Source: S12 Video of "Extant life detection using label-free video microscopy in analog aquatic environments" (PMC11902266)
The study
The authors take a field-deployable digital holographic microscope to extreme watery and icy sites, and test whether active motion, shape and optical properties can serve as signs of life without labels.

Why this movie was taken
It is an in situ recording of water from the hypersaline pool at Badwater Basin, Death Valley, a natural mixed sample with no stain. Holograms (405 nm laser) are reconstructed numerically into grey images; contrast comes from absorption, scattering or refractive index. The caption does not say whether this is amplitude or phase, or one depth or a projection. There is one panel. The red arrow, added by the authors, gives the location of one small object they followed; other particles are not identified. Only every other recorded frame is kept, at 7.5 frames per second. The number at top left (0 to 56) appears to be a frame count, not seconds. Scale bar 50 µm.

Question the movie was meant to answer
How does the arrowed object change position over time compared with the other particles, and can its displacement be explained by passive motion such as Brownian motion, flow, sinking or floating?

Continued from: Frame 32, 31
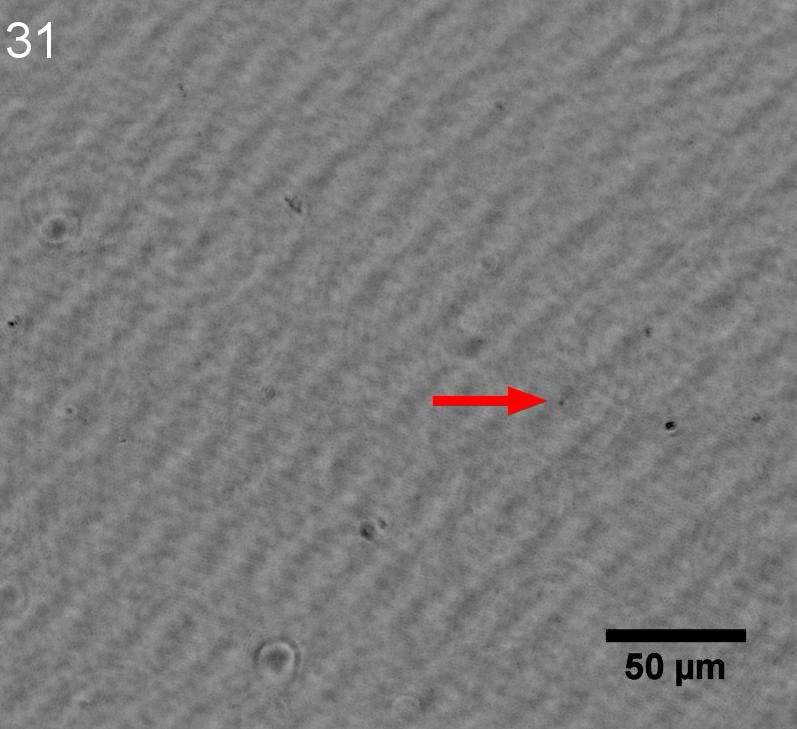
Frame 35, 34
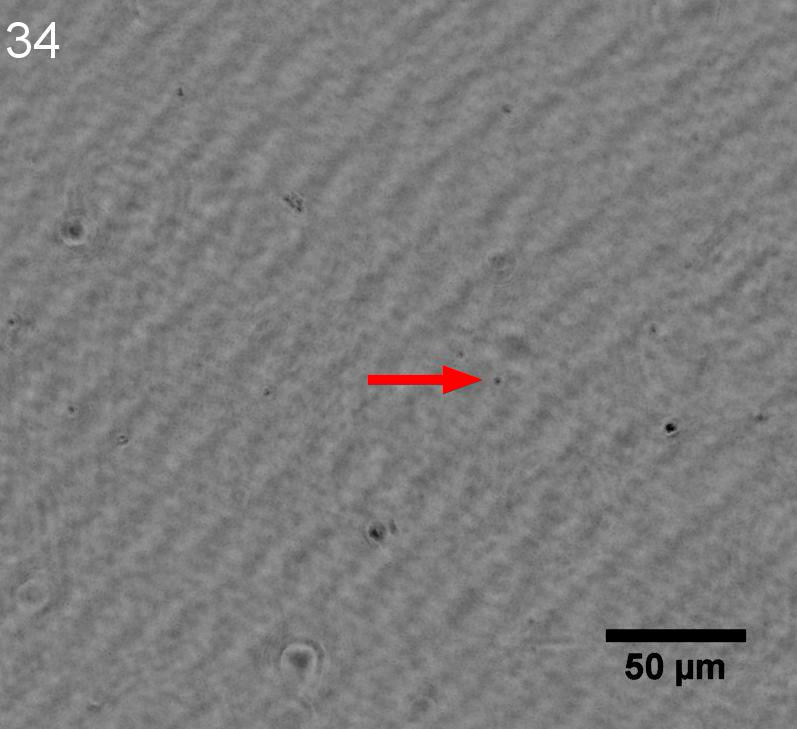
The arrowed object stops curving and holds a straight upstream run, as a cell with steady thrust between turns would. It covers about 24 µm in three nearly collinear steps (near 60 µm/s if counts are evenly spaced), almost 23 µm of that against the drift. A blurred body carried the other way by about 14 µm ends up past it, roughly 14 µm to one side, so the two move oppositely within a small area, though perhaps at different depths.

Its steps are about 8, 10 and 6 µm. The ringed objects advance about 1 µm farther in the last count than in the one before, too little for a stronger opposing current to account for the short step. That drift instead hints at a longer time gap, which makes the shortfall more telling: the cell may have paused, tilted toward or away from the viewer, or begun to turn between frames.

A fixed thrust asymmetry, which I offered for the last turn, should have kept bending the path, so it now fits less well. Intermittent steering remains possible, as does shear, which turns an elongated swimmer more slowly once it nears the flow axis.

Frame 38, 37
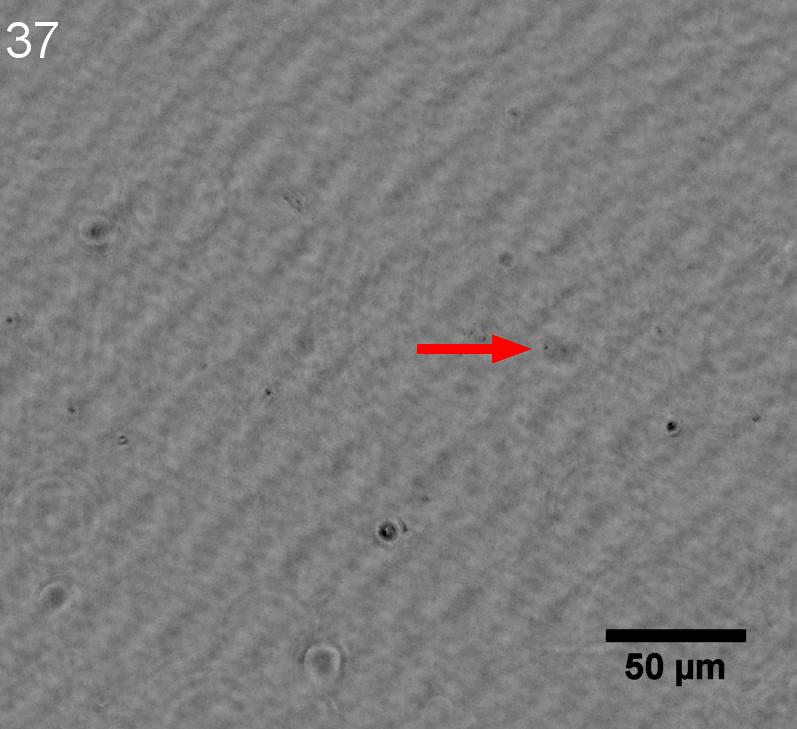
The arrowed object abruptly reverses out of its upstream run and then turns sideways, as a cell that switches its thrust and then reorients would. It first runs back about 8–9 µm, nearly opposite its previous heading, then swings through roughly 60–65° and covers two nearly collinear 8–9 µm steps, mostly across the drift.

Drift could help the backward step, but no neighbour surges to match it: the ringed objects advance only 2–3 µm per count and the fast blurred body about 5 µm. None shares the roughly 13 µm of crosswise travel, so shear or a change in flow explains this sequence poorly.

This is the fourth near-reversal (after about clocks 8, 19 and 27). Sharp sideways turns followed three of them within one to three counts, and the one near 27 led into a bend, which strengthens the resemblance to reverse-and-flick swimming. The spacing is uneven, and without a resolved filament a turning flagellate remains possible. The object ends about 5 µm from the blurred body, but unknown depths prevent any claim of contact.

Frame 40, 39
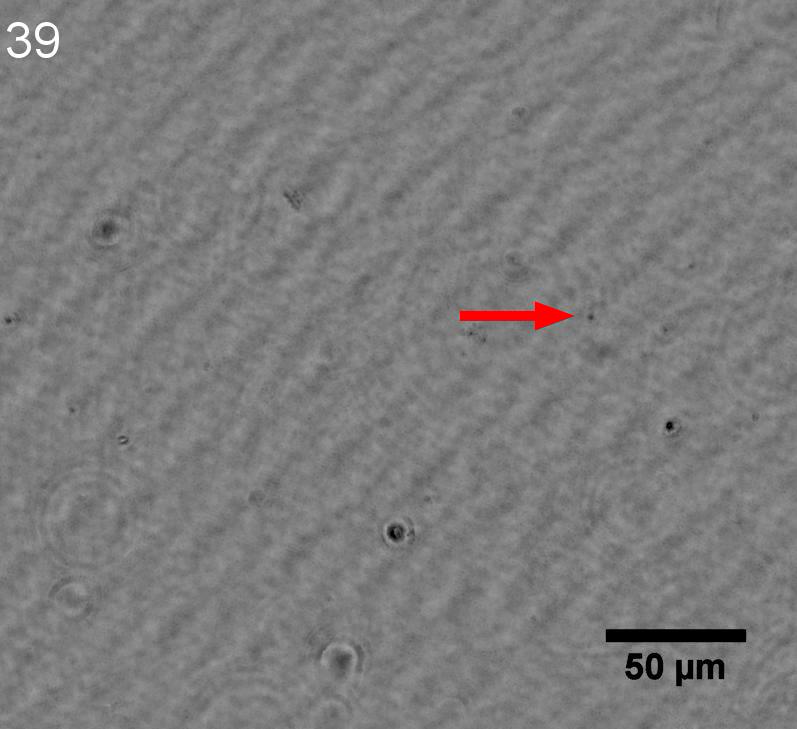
The arrowed object settles into a straight run after its last turn, as a cell with its thrust steady again would. Its two steps, each about 9–10 µm, are nearly collinear and lie about 35° off the drift axis, giving near 72 µm/s if counts are evenly spaced.

Flow could supply much of this, since the object gains about 16 µm with the drift and the fast blurred body advances about as far. However, that body hardly shifts sideways, whereas the object gains 11 µm across the drift, widening their separation from about 5 to 13 µm. It therefore did not stay attached after their close pass.

If the two share a depth, swimming through the fluid need be only about 5–6 µm per count. If the object lies in slower fluid, like that carrying the ringed objects (2–3 µm per count), it needs about 8 µm, closer to my earlier 7–11 µm estimate. Constant thrust therefore remains plausible, but unknown depth keeps it unproven.

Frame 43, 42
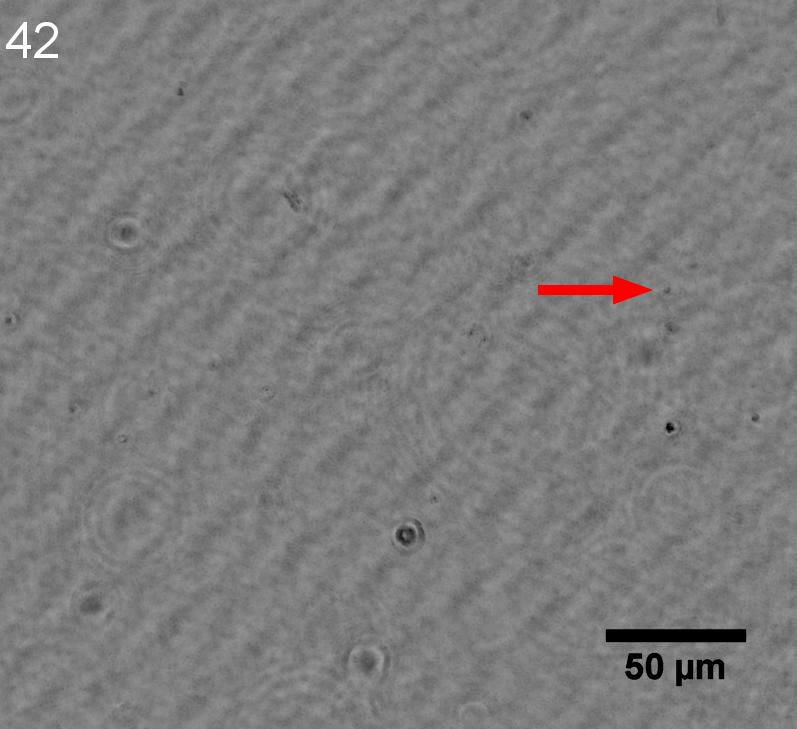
The arrowed object keeps running with the drift on a gently wavering heading, as a cell under steady thrust between turns would. It covers about 29 µm in three nearly equal steps (9–10 µm, near 72 µm/s if counts are evenly spaced). Flow could supply part of this, but the fastest drifting bodies advance only about 16 µm against its 27 µm. They also take uneven steps that the object does not follow, and scarcely share its 9 µm crosswise gain.

Relative to those bodies it would need about 5 µm per count, and relative to the slower ringed objects 7–8 µm. Both match the previous run, so constant thrust still fits, with depth unresolved.

Its heading first swings about 20° toward the drift axis, then bends back by 10–15°. Thermal rotation could produce such a mild weave without the motor reversing. The object also fades, but other specks sharpen or fade simultaneously, so a refocus prevents reading this as swimming in depth.

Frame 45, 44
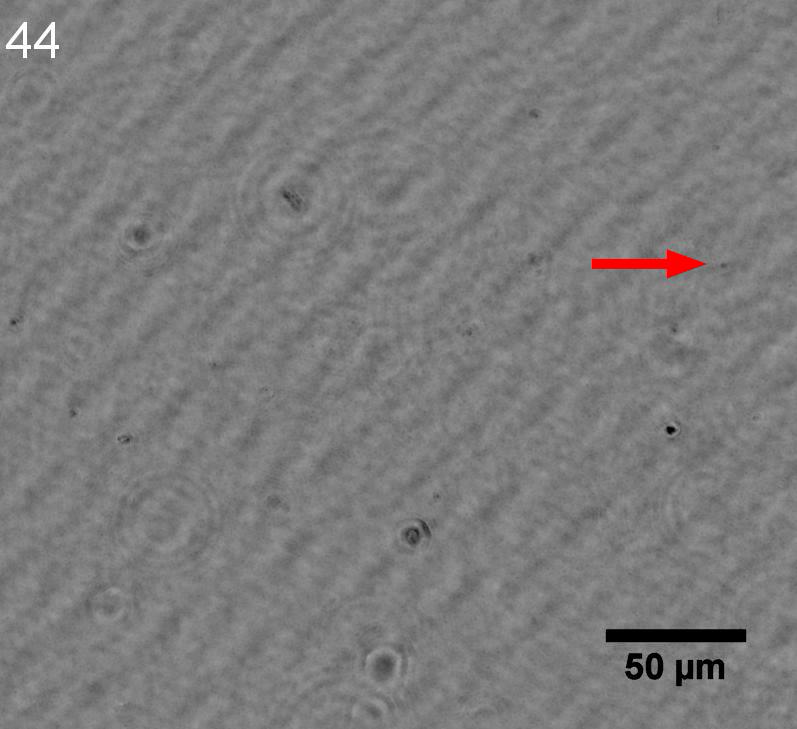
The arrowed object holds its run, as a cell under steady thrust between turns would, covering about 22 µm on a nearly straight heading some 25° off the drift axis. Its path since the last abrupt turn is now well over 70 µm without another reversal.

Its two steps, about 14 and 8 µm, need not show a burst and then slowing of the motor. Three ringed objects also shorten their second step, by roughly 20–40%, so uneven timing probably explains much of the change; the fast blurred body does not follow, so a real slowing cannot be excluded.

Flow contributes, since drifting bodies advance up to about 12 µm against the object's 20 µm. None matches its 9 µm crosswise gain. Subtracting that range of drift leaves about 6–9 µm of swimming per count, again close to earlier runs. The object also appears to pass within about 6 µm of a faint stationary speck without deflecting, though their depths may differ.

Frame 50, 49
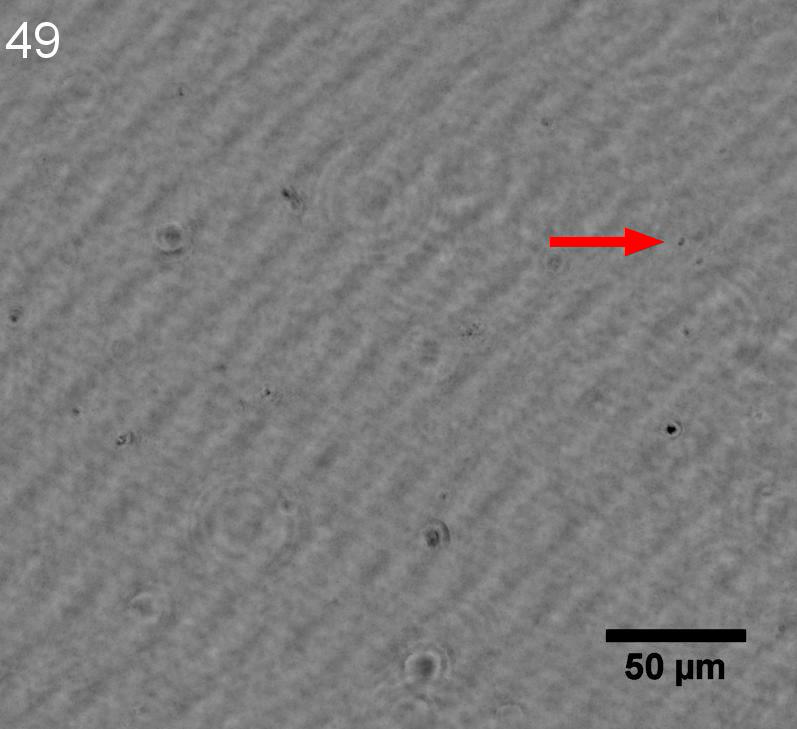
The arrowed object ends its long run with a nearly complete reversal, most simply explained by a swimming cell reversing its thrust. It advances about 13 µm with the drift, turns through roughly 165° within a count, then travels about 29 µm mostly upstream over four counts. The ringed objects keep moving forward, by about 8–15 µm, and a fainter body by nearly 30 µm, so flow cannot carry it back.

Its upstream steps (about 5–9 µm, near 54 µm/s if counts are evenly spaced) are shorter than the forward one. Adding 2–3 µm per count of opposing drift gives roughly 8–11 µm, so constant thrust still fits if the cell shares that flow; its closely retraced reversal near clock 27 suggested slower fluid, so weaker thrust or travel in depth may contribute.

No abrupt sideways turn follows yet; the heading only curves by about 40°, more than half of it after a close pass by a faint speck. This fifth reversal therefore supports repeated reversing but does not add to the reverse-and-flick resemblance. Contact cannot be inferred without depth.

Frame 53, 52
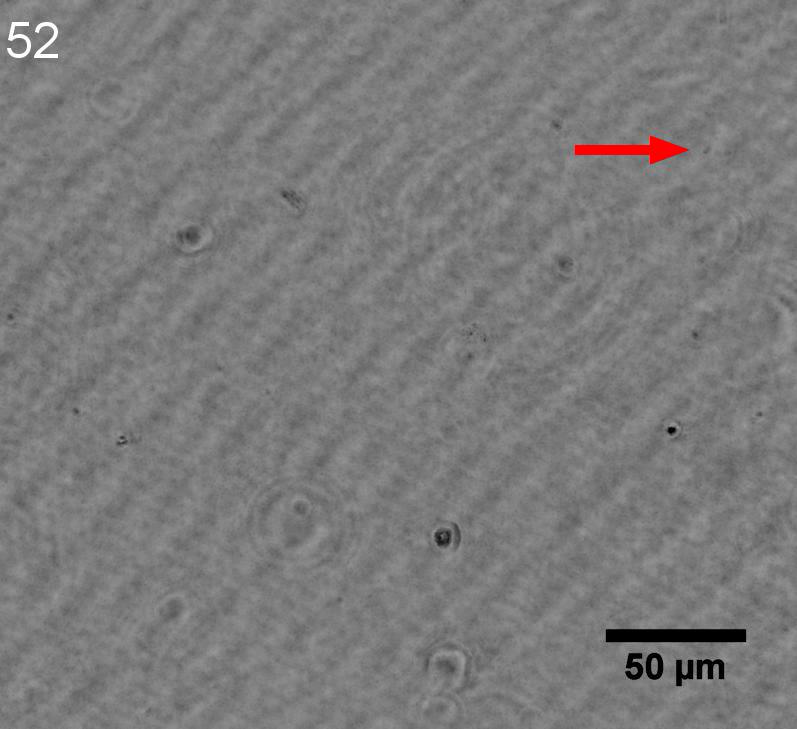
The arrowed object swings from its mostly upstream run into fast travel across the current, as a cell that steers while keeping up its thrust would. Its heading starts about 20° upstream of crosswise, turns by nearly 50° in one count, then holds about 25–30° downstream of crosswise. It covers about 37 µm, some 33 µm of it crosswise, while no drifting body shifts sideways by more than a micrometre or so.

The drifting bodies advance about 4–21 µm, so flow could supply most of its late downstream gain. Removing that flow still leaves a turn, and the crosswise travel needs propulsion.

Its steps lengthen (about 10, 11 and 16 µm), while the drifting bodies step only slightly farther, if at all, in the last count. Uneven timing therefore explains little of that lengthening; the cell may have sped up or turned to swim more nearly in the image plane. The object also fades as neighbours change focus, so no depth change can be claimed.

The fifth reversal now leads to sideways travel after all, but through a bend spread over several counts, which looks less like a single flick.

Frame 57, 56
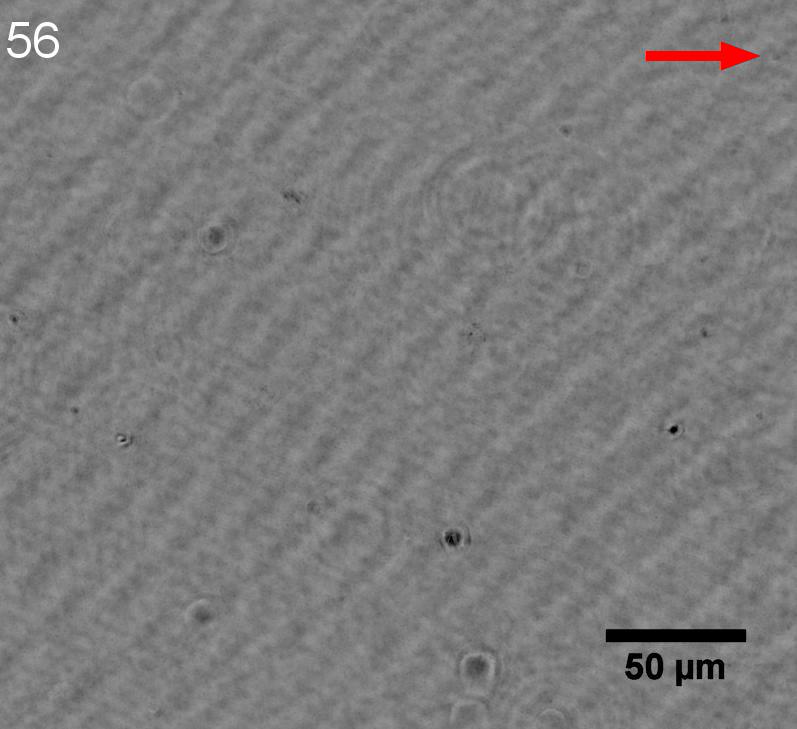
The arrowed object holds a fast, nearly straight run across the current to the end, as a cell with steady thrust between turns would. It covers about 42 µm in four steps of roughly 9–13 µm (near 79 µm/s if counts are evenly spaced), heading about 35–40° downstream of crosswise. Drifting bodies advance about 3–20 µm and could supply much of its 25 µm downstream gain, but none shares its 33 µm crosswise travel. Removing that drift leaves roughly 8–9 µm of swimming per count, again within the earlier 7–11 µm estimate.

Across the movie, the object sustains runs with, across and against the flow, and reverses five times while its neighbours keep drifting forward. Brownian motion, buoyancy and the visible flow cannot explain this, so self-propulsion by a living cell is the best reading. A fairly constant motor with repeated reorientation would account for it. Without a resolved archaellum or flagellum, its identity remains open; no stimulus or directed response is shown.

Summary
The system is natural desert brine in which drifting and settled particles share the water with one object that behaves as a swimming cell. At this scale, motion stops almost as soon as thrust does, so sustained travel needs a continuously working motor. The object ran straight at clock 0–6, reversed near clock 8, then curved round to run with the drift. It reversed near 19 and turned across the current at about 23. Near 27 it reversed again, backed along its own track, and bent upstream by 31. A fourth reversal near 34–35 led to a long downstream run, ended by a fifth near 45. It then ran upstream, bent crosswise and finished fast at 52–56.

Its path totals roughly 545 µm, averaging about 73 µm/s if counts are evenly spaced. A steady 10 µm of swimming per count plus only about 1–2 µm of drift describes it well, so a fairly constant motor with changing direction is plausible, working in slower fluid than the ringed objects. Rotating or beating filaments probably provide thrust, but none is resolved.

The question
The movie answers this clearly for displacement, but only partly for identity. The object ends about 190 µm from its start, whereas Brownian motion should move a 2–3 µm particle only a few micrometres in this time. Sinking or floating is also too slow. Drifting bodies keep one direction at different rates, and the dense speck stays within about 3 µm of its start. Frames 23–34 are strongest: the object crosses the current, returns within about 2 µm of the same line, then runs upstream. The reversals near 8, 19, 34–35 and 45 support them. Frames 14–18 and 37–44 are weaker, because flow could have helped. No other compact speck was seen making such crosswise runs. Unknown depth leaves an unseen local flow possible but unlikely. Tracking relies on the authors' arrow.

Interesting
1. The cell reverses at intervals of about 7–11 counts (near 1–1.5 s if evenly spaced), and each reversal is followed within one to five counts by a sideways turn: sharp after three, a bend after two. In *Vibrio alginolyticus*, reversals alternate with flicks (PMC4659942), so this could be reverse-and-flick swimming, or a turning flagellate. Repeated reversal is well supported; the mechanism is not. Faster imaging with filament staining, and many more tracks, could separate them.

2. The cell looks far too lively for the haloarchaea measured so far: two cultured strains swam at about 2 µm/s and reversed only every 12–15 s (PMC7478972), whereas some marine bacteria reach about 100 µm/s (PMC12173485). It may be a fast halophilic bacterium or a small flagellate. I am moderately confident in the speed but unsure of the identity. Drifting bodies take longer steps together every few counts, so the time gaps are probably uneven. True timestamps and depth-resolved tracks would correct the speed; sorting motile cells for sequencing, or testing motor-specific inhibitors, could identify the cell.

3. After reversing near 27, the cell backs along its outward track for about three counts and then bends from crosswise to upstream by 31. Retracing suggests the motor switched without the body turning; the later bend could be shear or steering. Confidence in any upstream preference is low, because it later swims with the drift. Comparing many cells in still brine and controlled flow, with drift bodies used to map the shear, would test this.

